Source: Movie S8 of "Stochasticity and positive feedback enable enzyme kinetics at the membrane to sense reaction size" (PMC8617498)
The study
The authors reconstitute soluble lipid kinases, lipid phosphatases and Ras activators on artificial membranes, with no cells, and measure how their reactions proceed on membranes of different area.

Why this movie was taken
It tests one enzyme of the panel, the kinase domain of PIP5K (2 nM), which uses ATP to convert the lipid PI(4)P to PI(4,5)P2 and also binds PI(4,5)P2. The membrane is a flat supported lipid bilayer on glass. Thin chromium lines divide part of it into 5 × 5 µm corrals (the grid, left); the unpatterned area (right) is free bilayer. Lipids diffuse within a corral but cannot cross the lines; all regions share the same solution. The greyscale signal is Alexa488-PLCδPH (20 nM), a sensor that binds PI(4,5)P2, so brightness reports the product; imaging is apparently by TIRF. One panel; the printed clock runs from 00:00 to 12:30, read as min:s, about 10 s per frame. Scale bar 10 µm.

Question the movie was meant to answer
How does the PI(4,5)P2 signal change over time in the corrals and in the free bilayer, and how do the two regions compare?

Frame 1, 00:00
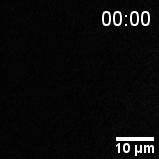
The system is a cell-free signalling reaction on a supported lipid bilayer, where the PIP5K kinase domain uses ATP to phosphorylate PI(4)P into PI(4,5)P2. At 2 nM the kinase is sparse and must land on the membrane from solution before it can work. It also binds its own product, so each PI(4,5)P2 it makes can help to hold or recruit more kinase, a positive feedback that should make the reaction start slowly and then accelerate. The PLCδ PH domain reads out the reaction by binding PI(4,5)P2 reversibly.

Chromium lines confine lipids and any membrane-bound kinase to 25 µm² corrals, while kinase, ATP and sensor are exchanged through the shared solution. The experiment therefore asks whether membrane area alone changes the pace of the reaction, and whether individual corrals differ when only a few kinase molecules are bound in each.

At the start, the membrane holds too little PI(4,5)P2 to recruit detectable sensor: corrals and free bilayer are equally dark, and even the grid cannot be made out. The substrate is presumably still almost all PI(4)P. A dark membrane does not exclude a few bound kinases or a trace of product, because the kinase is unlabelled and the sensor has a detection limit.

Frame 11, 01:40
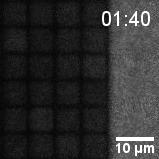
PIP5K is now producing PI(4,5)P2 on all the membranes, but product builds up much faster on the free bilayer. Sensor binding is just detectable by 00:10, stronger on the free bilayer by 00:20, and rises there evenly, with no front spreading. The rise is not linear: it roughly doubles its rate between 00:30 and 01:40. This acceleration without a long lag is what feedback from product binding would give.

All corrals gain sensor too, but at 01:40 hold less than a third of the free bilayer's signal. They differ only modestly, which argues against a few rare kinase landings switching on single corrals while others stay empty. Corrals beside the open membrane look slightly brighter, but so do the chromium lines there, so that is probably stray light.

Since all regions share one solution, kinase should land equally often per unit area. The gap therefore probably arises after binding: on open membrane, bound kinase and its product can spread, and feedback draws on a large shared pool, whereas each corral must build up its own. The gap is present in the first detectable signal, so feedback would have to act at low product; loss of kinase or signal to the chromium is an alternative.

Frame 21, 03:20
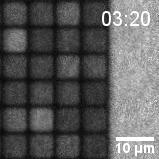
The corrals are now accelerating and drifting apart, as expected if kinase that binds its own product amplifies small early differences. Their rise steepens gradually, most clearly after about 02:10. Two corrals, already slightly ahead of their neighbours at 01:40, now lead clearly, while some neighbours remain dim. Each corral is roughly evenly bright inside, so PI(4,5)P2 mixes within it, but a leader's advantage stops at the chromium lines.

Chance kinase binding probably matters here by giving graded head starts: away from the open membrane, the brighter corrals at 01:40 tend to stay ahead. In other work on the same kinase in 5 µm corrals, most of this divergence arose once product had built up and depended on the kinase dimerizing on the membrane (PMC9470164). Unequal starting lipid composition between corrals could also contribute.

The free bilayer stays ahead and even. It rises fastest at about 01:40 to 02:00, then slows and is almost level by 03:20, perhaps as PI(4)P runs down or the sensor nears saturation. By 03:20 the two leaders are rising about as steeply as the free bilayer did at its fastest, so confinement delayed their acceleration more than it limited it. Uniform optical dimming by chromium cannot explain the divergence among corrals, though it may still add to the gap.

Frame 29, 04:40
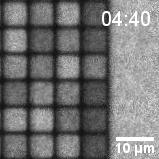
The corrals are now completing the same reaction at different speeds. The two early leaders brighten until about 04:10 and then level off close to the free bilayer, which itself has barely changed since 03:20. PI(4)P is probably running low in both, although sensor saturation could give the same plateau. That a corral can come this close to the open membrane weakens the idea that chromium dimming adds much to the gap: the corrals were mainly late, not optically dimmed.

Several intermediate corrals have now nearly caught the leaders. The slowest corrals are climbing too, but less steeply: from similar signal at 03:20, they gain only about half as much by 04:40 as intermediate corrals do. They are therefore not simply running the same course later. Fewer kinases held on those membranes, so that feedback takes hold more weakly, would fit, but the kinase is not seen.

All five of the slowest corrals lie in the column beside the free bilayer. Chance alone may not explain this; uneven illumination, or local capture of kinase by the product-rich open membrane, are possibilities, but one brighter corral in that column argues against a uniform effect.

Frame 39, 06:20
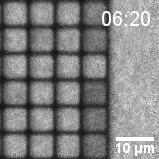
Most corrals are now converging on the same end state, as substrate limitation catches up with the feedback that had spread them apart. The leaders and the free bilayer stay on their plateaus while the intermediate corrals catch up, so by 06:20 nearly all corrals in the three columns away from the open membrane recruit similar amounts of sensor; two of them still sit slightly below the rest. With no phosphatase mentioned to reverse the reaction, an early lead lasts only until PI(4)P runs low, or the sensor stops reporting further product. The shared plateau makes large differences in starting PI(4)P less likely, leaving differences in bound kinase the better explanation for the pace.

Five of the six corrals beside the free bilayer still lag, although all are slowly gaining PI(4,5)P2. The sixth reaches the plateau by about 05:50, which weakens uneven illumination as the explanation: this column can be fully bright. Local kinase depletion by the open membrane remains possible but unproven, since this corral should have been affected too.

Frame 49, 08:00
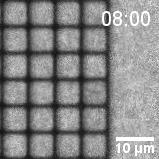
The last corrals are now finishing the reaction, so confinement delayed PIP5K without preventing it from converting these membranes. Away from the open bilayer, the two corrals still slightly short at 06:20 join the plateau by about 06:50. The five laggards beside the free bilayer gain sensor gradually, still clearly behind at 07:10 but approaching the shared plateau by 08:00. Only one, the dimmest at 06:20, remains visibly short of it. The other corrals and the free bilayer hold steady, as expected if little PI(4)P remains there or the sensor no longer reports further product.

The laggards evidently had usable PI(4)P and access to active kinase, which argues against defective membrane as the cause of their delay. They approach the plateau nearly four minutes after the leaders, despite equal area and the same solution. They were not clearly behind before about 02:10, and even at their fastest they rise less than half as steeply as the leaders did. A weak feedback phase, with little kinase held throughout, therefore fits better than a late start alone. Kinase capture by the open bilayer could have slowed this column, but it did not starve it; why the laggards cluster there remains unresolved.

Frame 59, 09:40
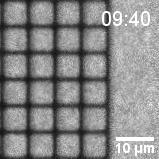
The reaction has now reached its endpoint in every corral: the last laggard, beside the free bilayer, gains its remaining PI(4,5)P2 and matches its neighbours by about 08:50. After that, neither the corrals nor the open membrane change beyond frame-to-frame noise. Kinase and sensor probably continue to bind and leave, but with little PI(4)P left, or with the sensor saturated, their turnover no longer changes the signal. The steady plateau also shows no sign of product loss, as expected with no opposing phosphatase mentioned.

The uniform endpoint means that corrals which differed by minutes in timing now carry no visible trace of that history. Confinement therefore affected how fast and how synchronously PIP5K worked, not how far the reaction visibly went. In other work, adding an opposing phosphatase can let such corrals settle into different lipid states; here only the timing diverged. Any slight remaining dimness of the corrals could come from the chromium.

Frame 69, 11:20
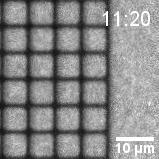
The reaction stays at its endpoint: between 09:40 and 11:20 neither the corrals nor the free bilayer gain or lose PLCδ PH sensor beyond frame-to-frame noise, and no corral, including the former laggards beside the open membrane, departs from the others.

This stability adds a little to the interpretation. The PI(4,5)P2 made in each corral persists, with no sign of reversal, and the sensor signal shows no obvious bleaching, probably helped by exchange of bound sensor with fresh sensor from solution. The corrals remain marginally dimmer than the open bilayer without closing that gap, so it looks like a fixed offset, perhaps optical blur or shading from the chromium, rather than unfinished catalysis. Sensor saturation could still hide slow conversion of leftover PI(4)P, so the plateau marks the end of the visible reaction and does not prove complete substrate consumption.

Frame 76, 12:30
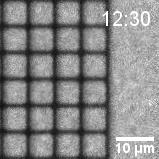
The reaction stays at its endpoint through the last frame: from 11:20 to 12:30 neither the corrals nor the open membrane gain or lose PLCδ PH sensor beyond noise, so PI(4,5)P2 persists on both.

Over the whole movie, the open bilayer converted first, nearing its plateau by about 03:20, while corrals got there from about 04:10 to 08:50, each on its own schedule. Chance binding alone would scatter corrals around the open membrane's pace, some ahead and some behind. Here even the leading corrals lagged by over a minute, although once under way they rose as steeply as the open membrane. A non-linear step that corrals take longer to engage would explain this, unless the chromium grid simply received less kinase. Product binding by PIP5K fits: on open membrane, early PI(4,5)P2 and bound kinase spread and recruit more kinase over a wide area, whereas each corral must start its own feedback from few molecules. The kinase is unlabelled, so this mechanism remains inferred; a kinase mutant unable to bind product would test it.

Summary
PIP5K (kinase domain, unlabelled) lands from solution and uses ATP to convert PI(4)P into PI(4,5)P2. Because it also binds PI(4,5)P2, product should retain more kinase and speed the reaction, although this movie shows only the product, through reversible PLCδ PH binding.

All membranes started dark at 00:00. Sensor binding was detectable by 00:10, and the open bilayer pulled ahead by 00:20, accelerated evenly until about 02:00, and neared its plateau by about 03:20. The corrals rose slowly at first, then steepened and diverged, most clearly after 02:10. Two leaders levelled off around 04:10, most others had caught up by 06:20, and the last laggard finished about 08:50. Each corral stayed roughly even inside, so lipids mixed within it while the chromium lines kept its lead or delay local.

From then to 12:30 the signal held steady, as expected when PI(4)P runs low with no phosphatase, though sensor saturation could hide remaining conversion. Confinement changed pace and synchrony, not the visible endpoint.

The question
PI(4,5)P2 rises to a plateau in both regions, but faster on the open bilayer, and the corrals rise later and out of step. Half-rise comes at about 01:40 on open membrane and between about 02:55 and 05:20 in the corrals. The movie answers this descriptive question clearly. At 03:20 the open membrane is near its plateau while every corral is dimmer and the corrals differ; at 06:20 most have caught up, except five beside the open bilayer and two others slightly short; at 09:40 and 12:30 all match, about 5% below the open membrane, an offset that may be optical.

The movie answers the cause only partly. The pattern fits product feedback working better on a large shared membrane, with chance kinase binding spreading the corrals. In other work, corrals of the same size also diverged with this kinase, but little with a mutant that cannot dimerize (PMC9470164). However, kinase is unseen and only one corral size is shown. Chromium effects are not excluded here, but in the companion SOScat movie (S10, also 2 nM enzyme) corrals keep pace with open membrane, so a grid does not by itself delay a reaction.

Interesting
1. The five slowest corrals all border the open bilayer. Product-rich membrane might capture kinase nearby, but the sixth corral there was delayed much less, and local bilayer quality could differ. Companion movies with PTEN (S2) and SOS (S9, S10) on similar grids show no such slow column. Confidence in the clustering is high here; in the cause, low. Imaging many grid edges, with labelled kinase and mixed solution, would test it.

2. These laggards were not simply late. They were not clearly behind before about 02:10, then climbed over several minutes at less than half the leaders' top rate, whereas the leaders went from a quarter of their final signal to plateau in about two minutes. Laggards may hold fewer kinases throughout the feedback phase. Confidence in the different slopes is high, in the cause moderate to low; counting single labelled kinases in each corral would test it.

3. Even the fastest corral trailed the open membrane by over a minute at half-rise, yet then rose as steeply. Confinement here delayed the acceleration without lowering the top speed of the leaders. Feedback may take longer to engage with few molecules, or chromium may adsorb kinase. Confidence in the cause is moderate to low; varying corral size at constant chromium coverage, and using a product-binding mutant, would separate these.

